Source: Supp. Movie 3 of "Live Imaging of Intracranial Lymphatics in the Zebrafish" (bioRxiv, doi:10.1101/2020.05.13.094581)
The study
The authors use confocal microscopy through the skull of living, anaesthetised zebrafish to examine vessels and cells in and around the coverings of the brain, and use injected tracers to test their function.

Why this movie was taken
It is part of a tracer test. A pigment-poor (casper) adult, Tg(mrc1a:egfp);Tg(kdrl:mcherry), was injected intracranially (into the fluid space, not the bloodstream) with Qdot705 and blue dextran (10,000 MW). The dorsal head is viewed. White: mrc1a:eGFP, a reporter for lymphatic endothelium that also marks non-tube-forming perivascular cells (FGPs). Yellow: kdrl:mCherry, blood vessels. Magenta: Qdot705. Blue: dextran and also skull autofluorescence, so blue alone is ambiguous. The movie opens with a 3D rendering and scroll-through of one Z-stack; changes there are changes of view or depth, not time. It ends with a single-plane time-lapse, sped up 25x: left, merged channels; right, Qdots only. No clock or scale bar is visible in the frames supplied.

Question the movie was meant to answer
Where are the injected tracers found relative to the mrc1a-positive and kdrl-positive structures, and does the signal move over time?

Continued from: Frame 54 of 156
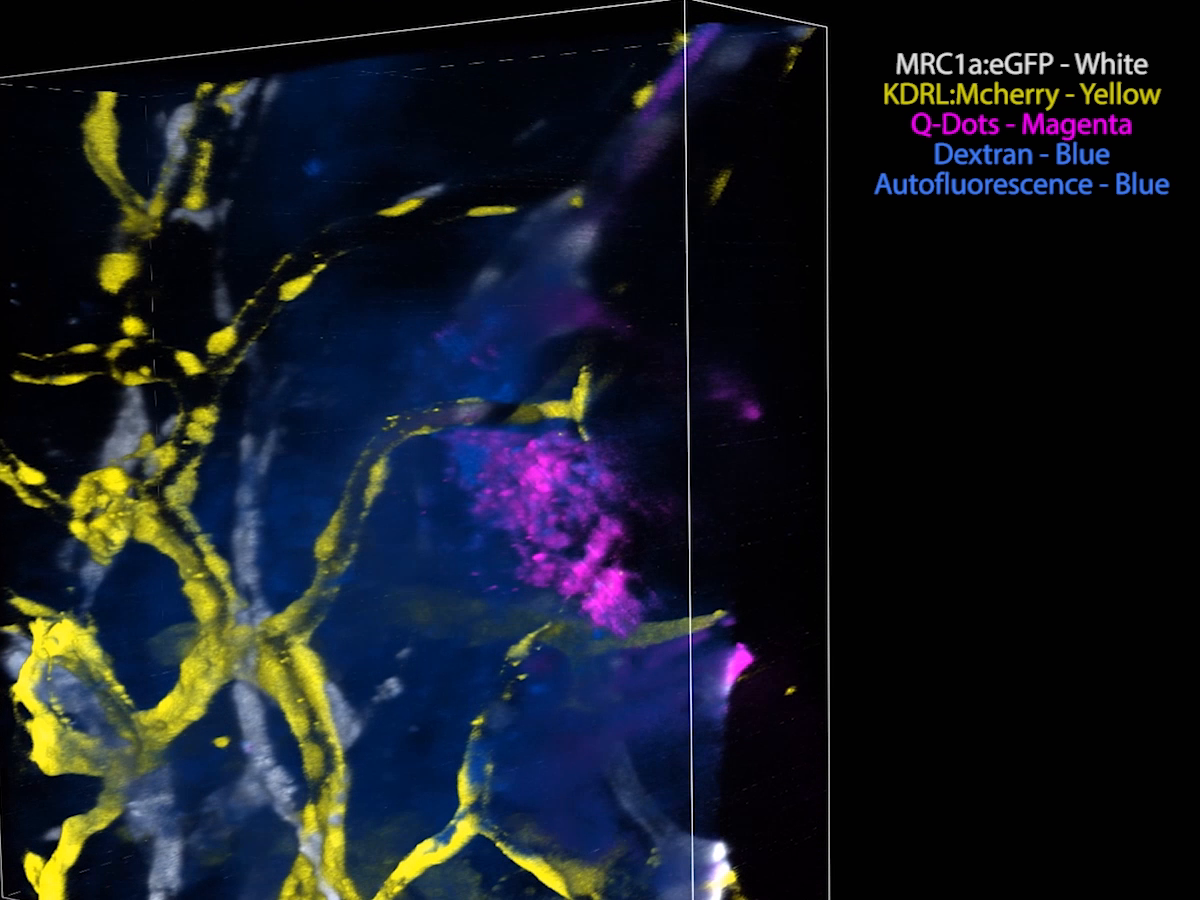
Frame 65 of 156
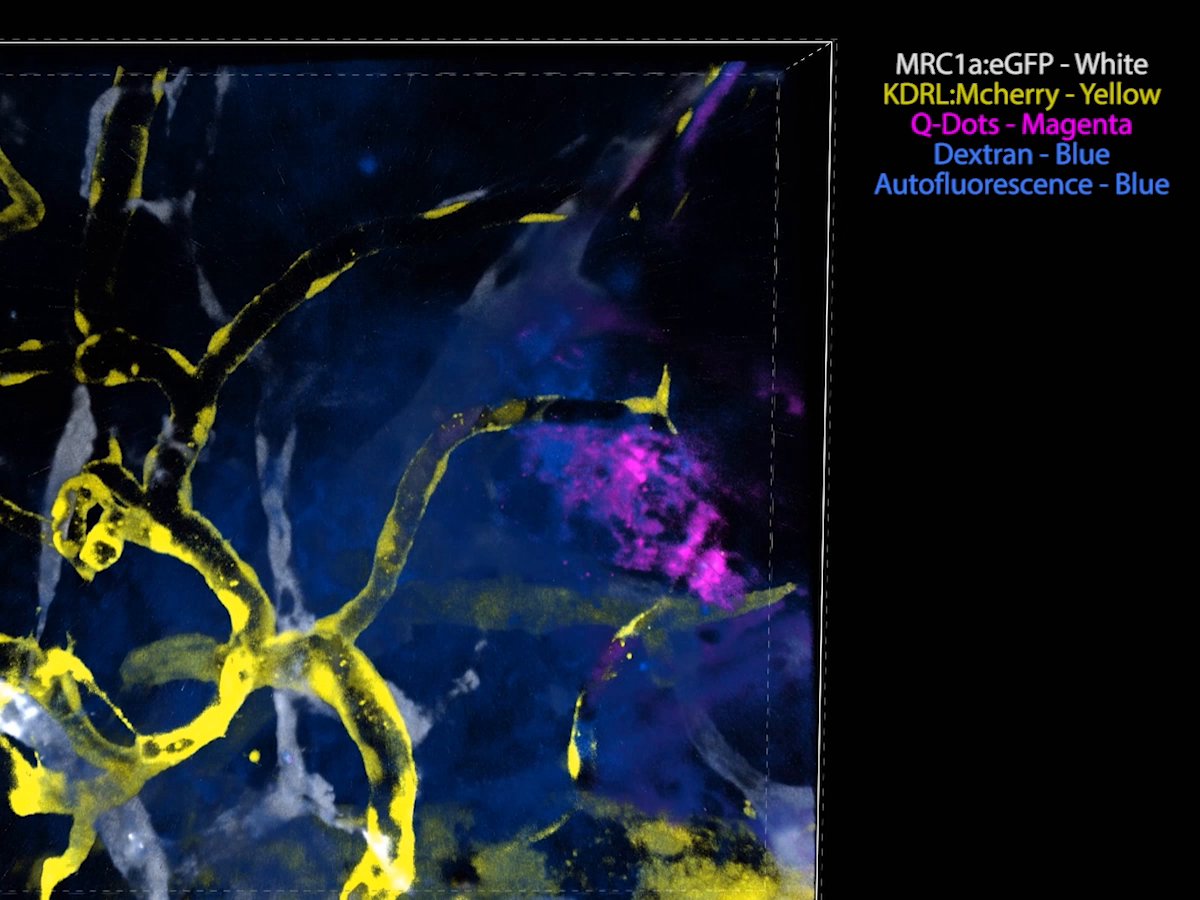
The tissue is unchanged: the volume reaches face-on, then its near side begins to be cut away, so the vanishing fork of a thin kdrl-positive vessel is loss of depth, not regression.

The cut opens several blood vessels, showing thin endothelial walls around dark lumens with no obvious Qdots; even the knotted vessel becomes a loop with a hollow centre. That strengthens the case against general tracer entry into blood. The grey-purple stretch I flagged beside the Qdot mass changes along its vessel with viewing angle, so much of it was probably signal seen through the lumen. A reddish tint within the partly removed vessel below is still unresolved.

The granular Qdot mass survives while that fork is removed, so it lies deeper than the fork, as its place in the autofluorescent layer predicts. Qdot signal also still trails beyond the angular end of the deeper mrc1a-positive widening, compatible with lymphatic entry, but its lumen is not yet sectioned.

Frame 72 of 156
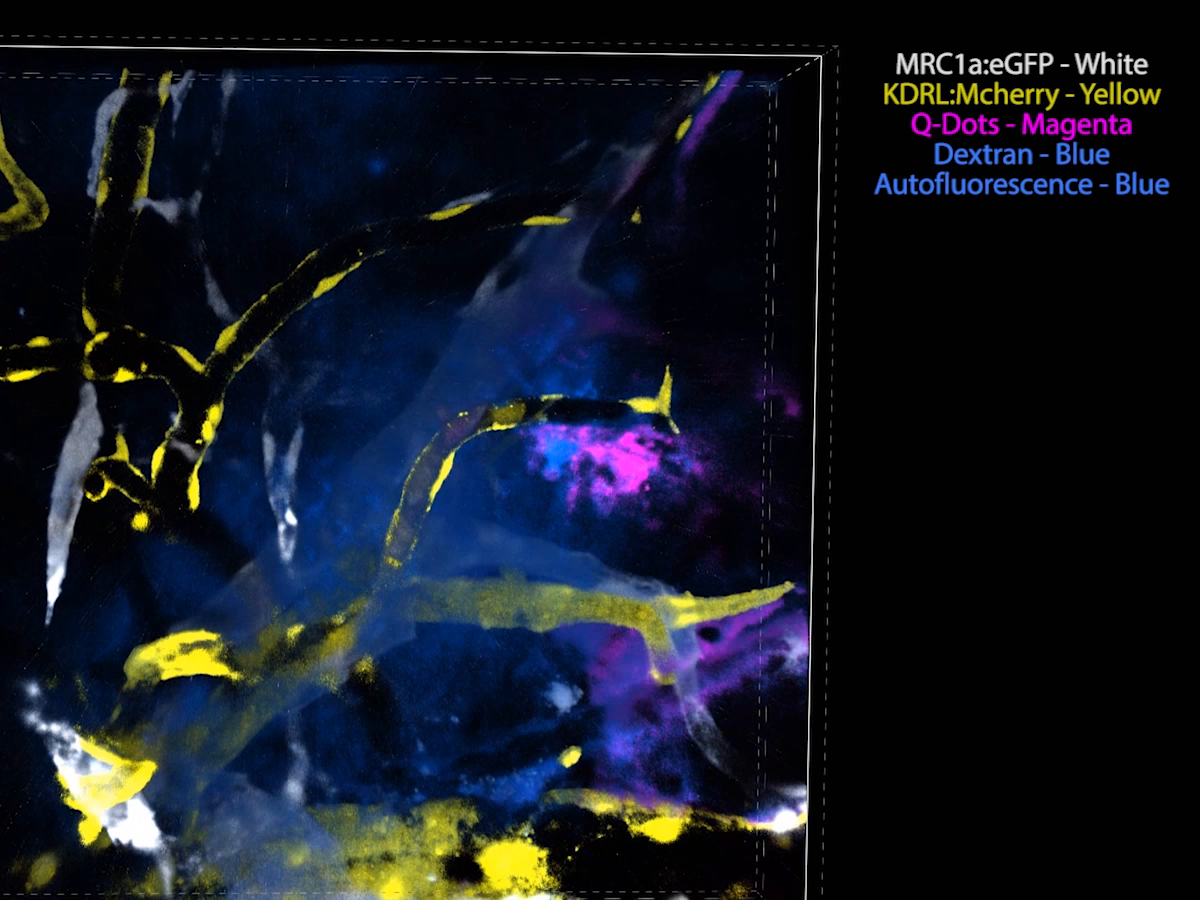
The tissue is unchanged; the cut moves deeper, so vessels disappear by section, not regression. Opening the mrc1a-positive strand above the vessel junction exposes bright walls around a dark slit. This is the best evidence so far that it is a lumen-bearing lymphatic rather than a row of FGPs, and the slit holds no obvious Qdots.

With the junction removed, a broad, pale mrc1a-positive band can be followed beneath it, with a branch along the deep kdrl-positive trunk. Qdots remain near the band's far widening but are not evident along most of its length, so any filling is still patchy.

The reddish tint I left unresolved in the lower blood vessel was probably not luminal: the vessel is cut away, yet diffuse Qdots remain there, deeper, beside a slender mrc1a-positive tube. The granular mass loses its lower end first, so it slopes through depth; blue grains at its margin probably represent dextran retained with it, though autofluorescence remains possible.

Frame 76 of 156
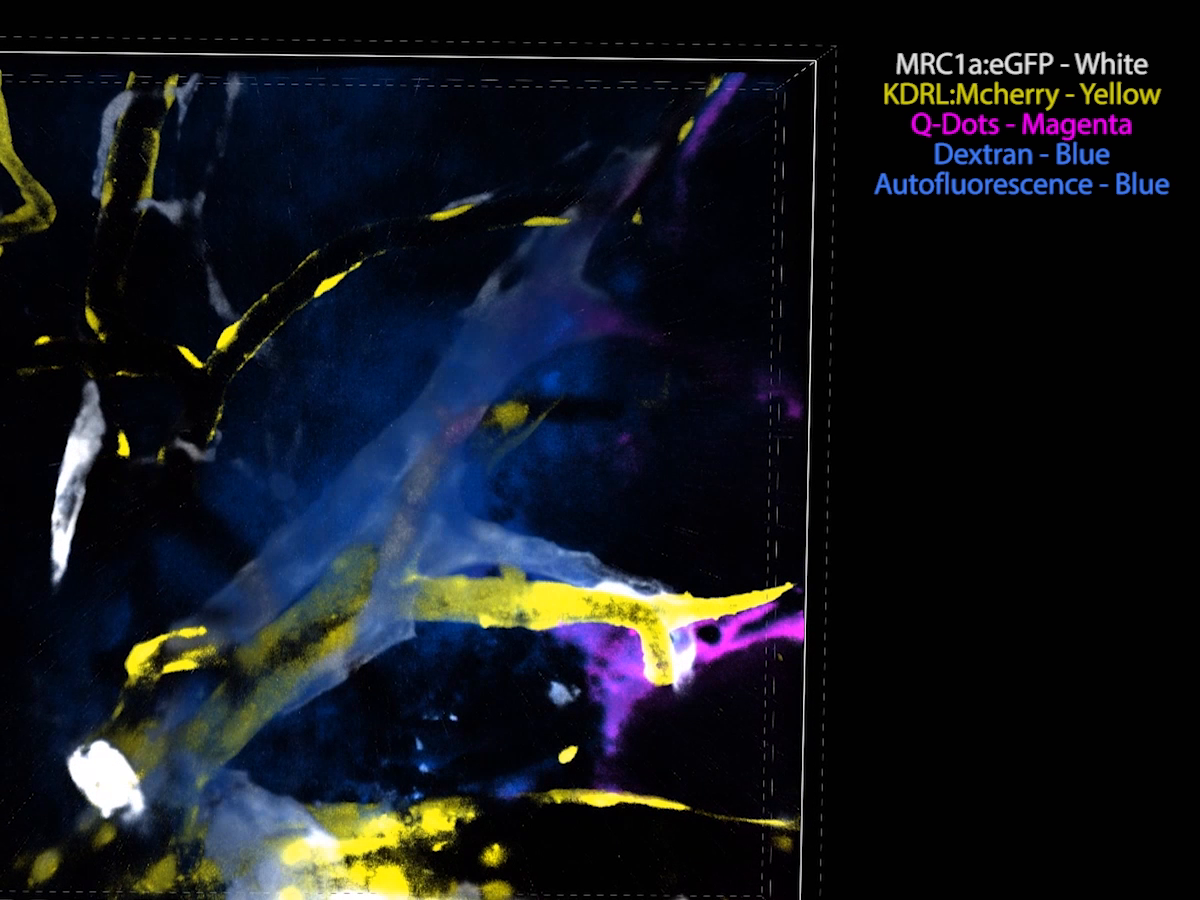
The tissue is unchanged; the cut deepens and separates the tracer pools by depth. The granular Qdot mass and adjoining blue grains almost vanish while the deep kdrl-positive trunk remains, so that deposit lies above the trunk, outside it and outside the broad mrc1a-positive band.

Clearing this layer shows the band as one smooth-edged, branching structure hugging the trunk and its side branch, as expected of a lymphatic travelling with a blood vessel. The band keeps a pale blue tint where some surrounding haze is lost, compatible with dextran inside, though autofluorescence remains possible.

The remaining deep Qdots form smooth, tapering streaks around a dark gap beside the bright mrc1a-positive stump, rather than clearly filling it. They may occupy a tissue space or a weakly labelled channel. A faint reddish strip still follows the thin blood vessel's course after its near wall is removed, so my see-through explanation is less secure: its far wall, tracer beneath or luminal tracer remain possible.

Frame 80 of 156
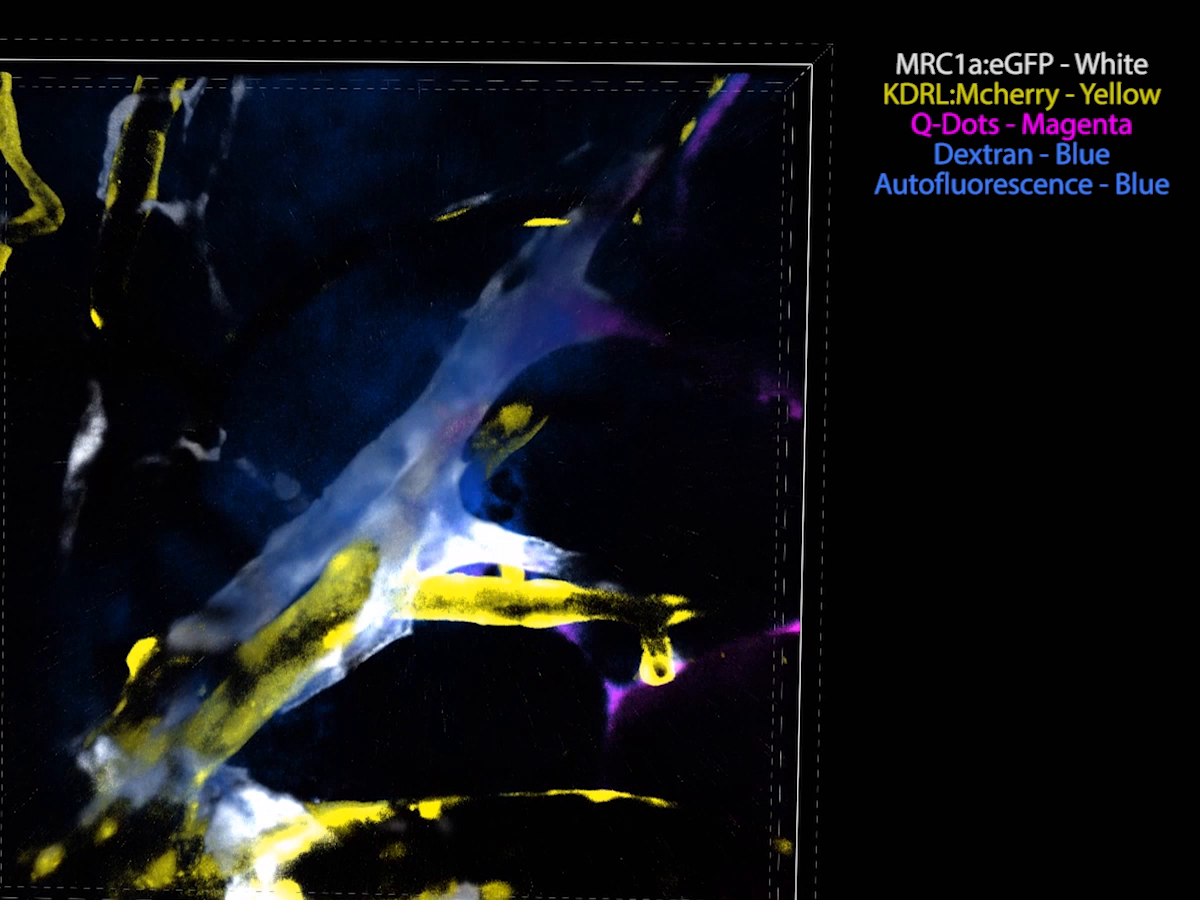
The tissue is unchanged; the cut goes deeper and opens the side branch of the deep kdrl-positive trunk. Its endothelium now outlines a dark lumen, and its short offshoot ends as a ring with a dark centre. Neither holds obvious Qdots, although tracer lies just outside, so this blood branch does not appear to be a route for it.

Those Qdots shrink to a concave-sided wedge with a thin line leading away, and they remain after most of the neighbouring mrc1a-positive stump is removed. This favours a narrow cleft between rounded tissue surfaces, probably a fluid space, over filling of that lymphatic. The isolated mrc1a-positive body nearby vanishes within a shallow depth, as a single FGP would, and never showed clear Qdots.

The broad mrc1a-positive band stands out more clearly, still tinted blue, with Qdots at its far widening and the adjoining projection. The faint reddish strip persists across it after further cutting, so its source probably lies within or beneath the band rather than in the removed thin blood vessel.

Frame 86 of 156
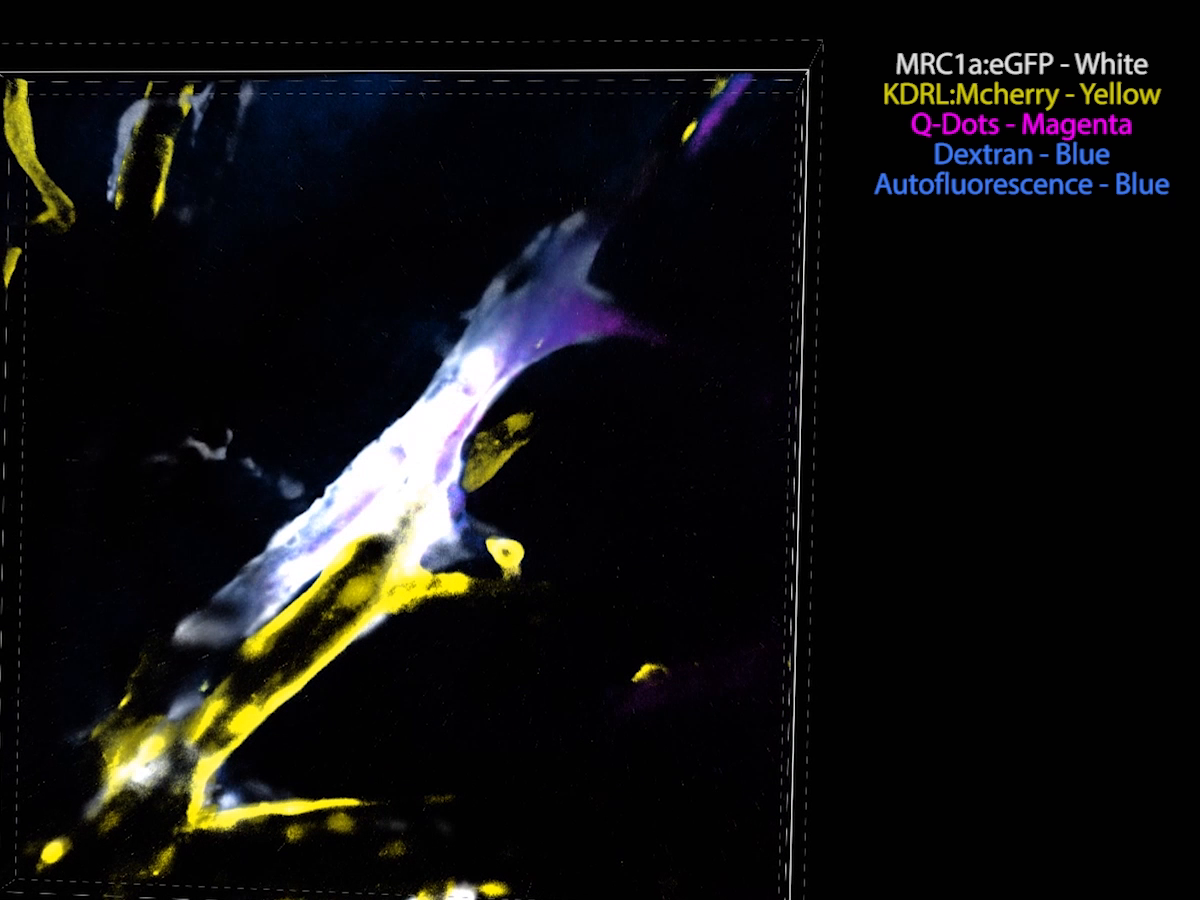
The tissue is unchanged, but the deeper cut now enters the broad mrc1a-positive band and gives the best support yet for tracer inside a lymphatic. As its near surface is removed, the band shows bright mrc1a signal with narrow Qdot streaks running lengthwise within its outline, and Qdots still fill much of its far widening. My earlier view that Qdots were not evident along most of the band was therefore partly an effect of overlying tissue. The faint reddish strip gives way to one of these streaks, so its source was probably Qdots in the band. The near-saturated signal still hides the boundary between wall and lumen.

The adjacent kdrl-positive trunk opens into a dark lumen between endothelial walls, with no obvious Qdots, which argues against tracer in the blood. The Qdot-filled cleft nearly disappears, so it is a separate, shallower pool. The surrounding blue haze clears while the widening keeps a blue tint, strengthening the case for dextran there, though not proving it.

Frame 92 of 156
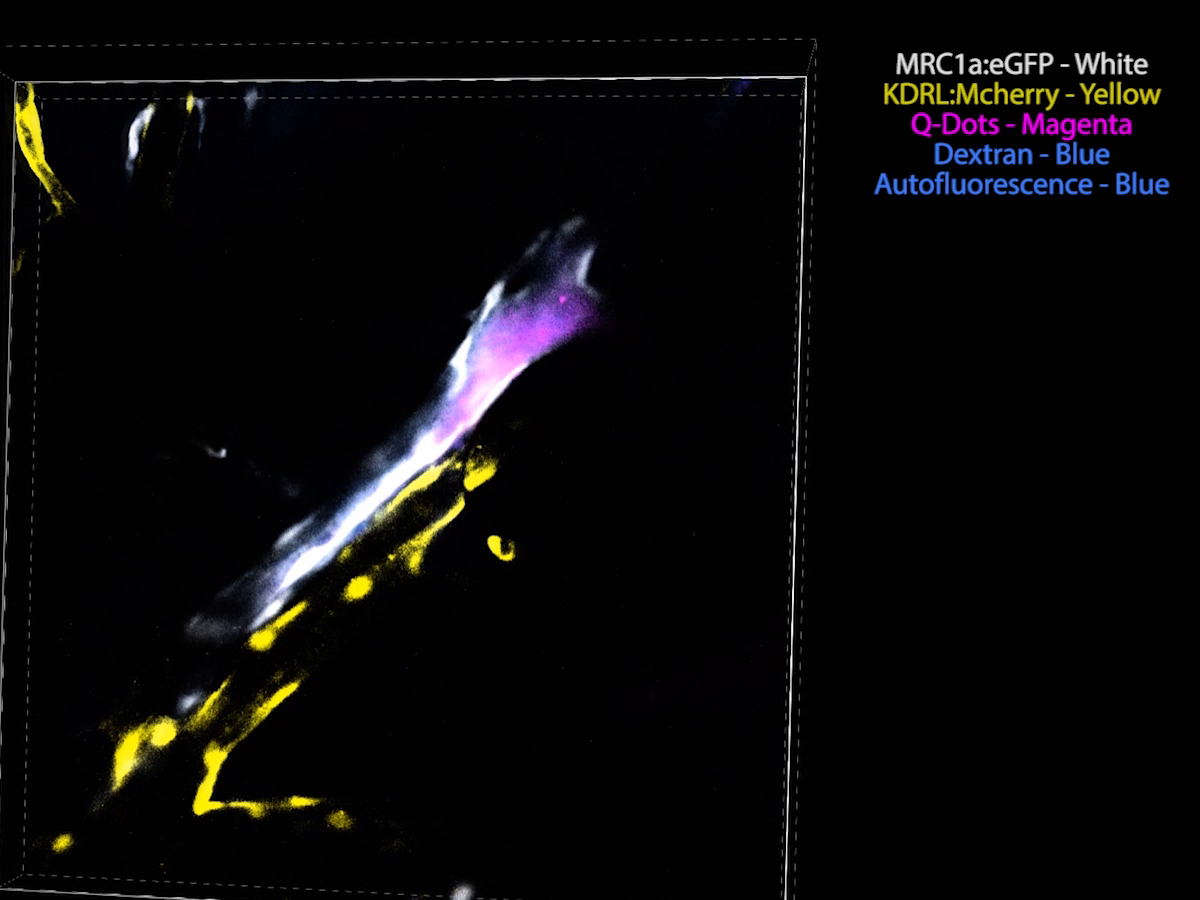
The tissue is unchanged. The deeper cut now shows Qdots as a smooth column within the far part of the mrc1a-positive lymphatic, with bright endothelium along one side and a thinner edge along much of the other. The signal fills the width between them rather than forming cell-sized puncta, apart from one bright speck. This favours tracer in a lumen over uptake by FGPs or a coating on the outer wall, although the far end still lacks a complete border.

The lymphatic's nearer stretch loses its lengthwise Qdot streaks and leaves mainly bright mrc1a signal, probably because the cut has reached its deeper wall there. The side projection is also gone, so it was a shallower extension, and a tributary remains unproven.

The neighbouring kdrl-positive trunk is reduced to thin, interrupted walls with bulges, probably endothelial cell bodies, around a dark lumen without obvious Qdots. Tracer thus appears selectively in the lymphatic, but location alone does not show flow.

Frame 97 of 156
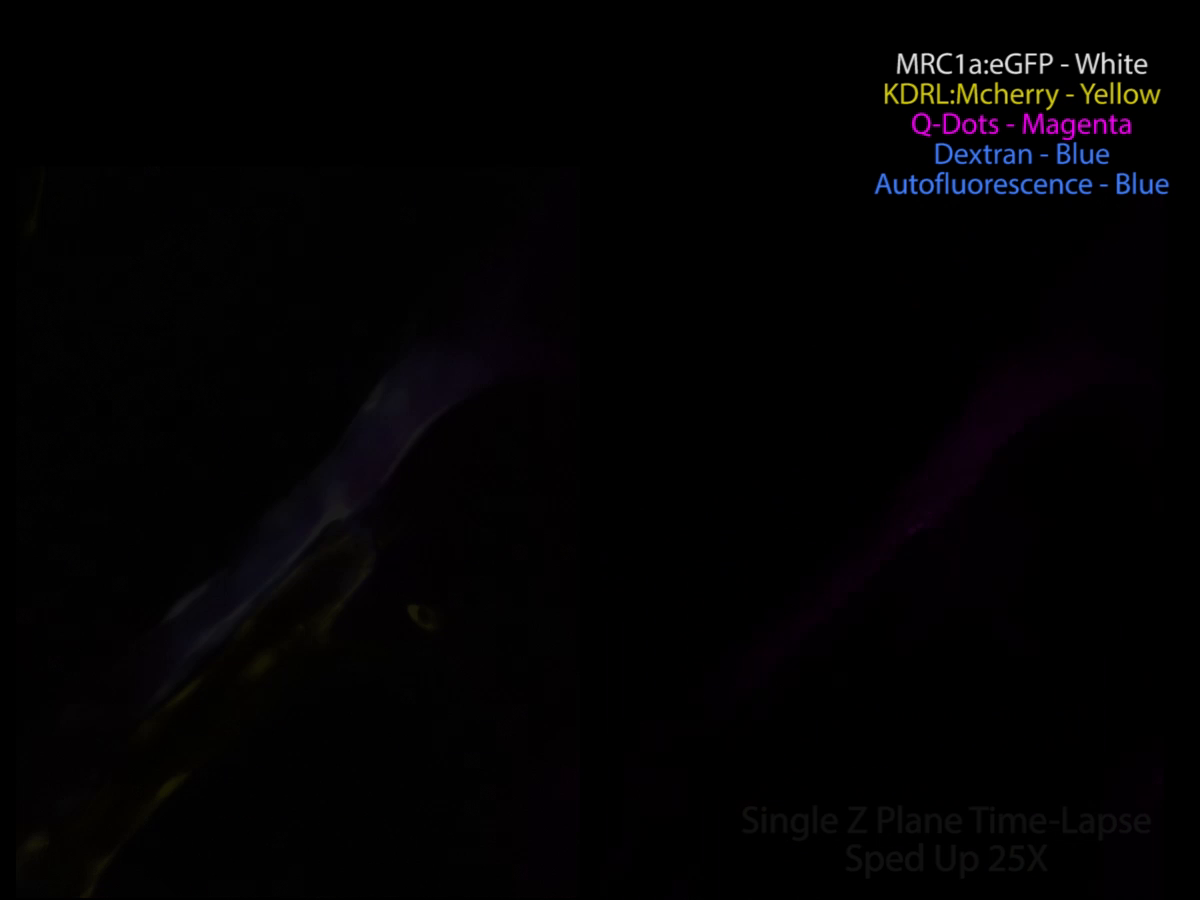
The volume holds still, then the movie fades into a single-plane time-lapse, so the sudden dimness is not loss of label or tracer. Even in this faint first view, the plane cuts the mrc1a-positive lymphatic lengthwise, with thin endothelial borders enclosing a tracer-filled interior. This is what a lumen should look like, and it supports drainage into a vessel over uptake by separate FGPs.

The Qdot-only view shows one smooth column, broad and strongest in the far part, narrower and weaker beside the kdrl-positive trunk. Tracer therefore continues through the nearer stretch, which supports my reading that the deeper cut lost it there by reaching the wall. The column narrows where brighter mrc1a signal edges inward, perhaps a fold or bend in the endothelium. The same interior carries blue signal, making dextran there more likely, though unproven.

The blood trunk shows no obvious Qdots within its rounded outline. Movement cannot be judged yet.

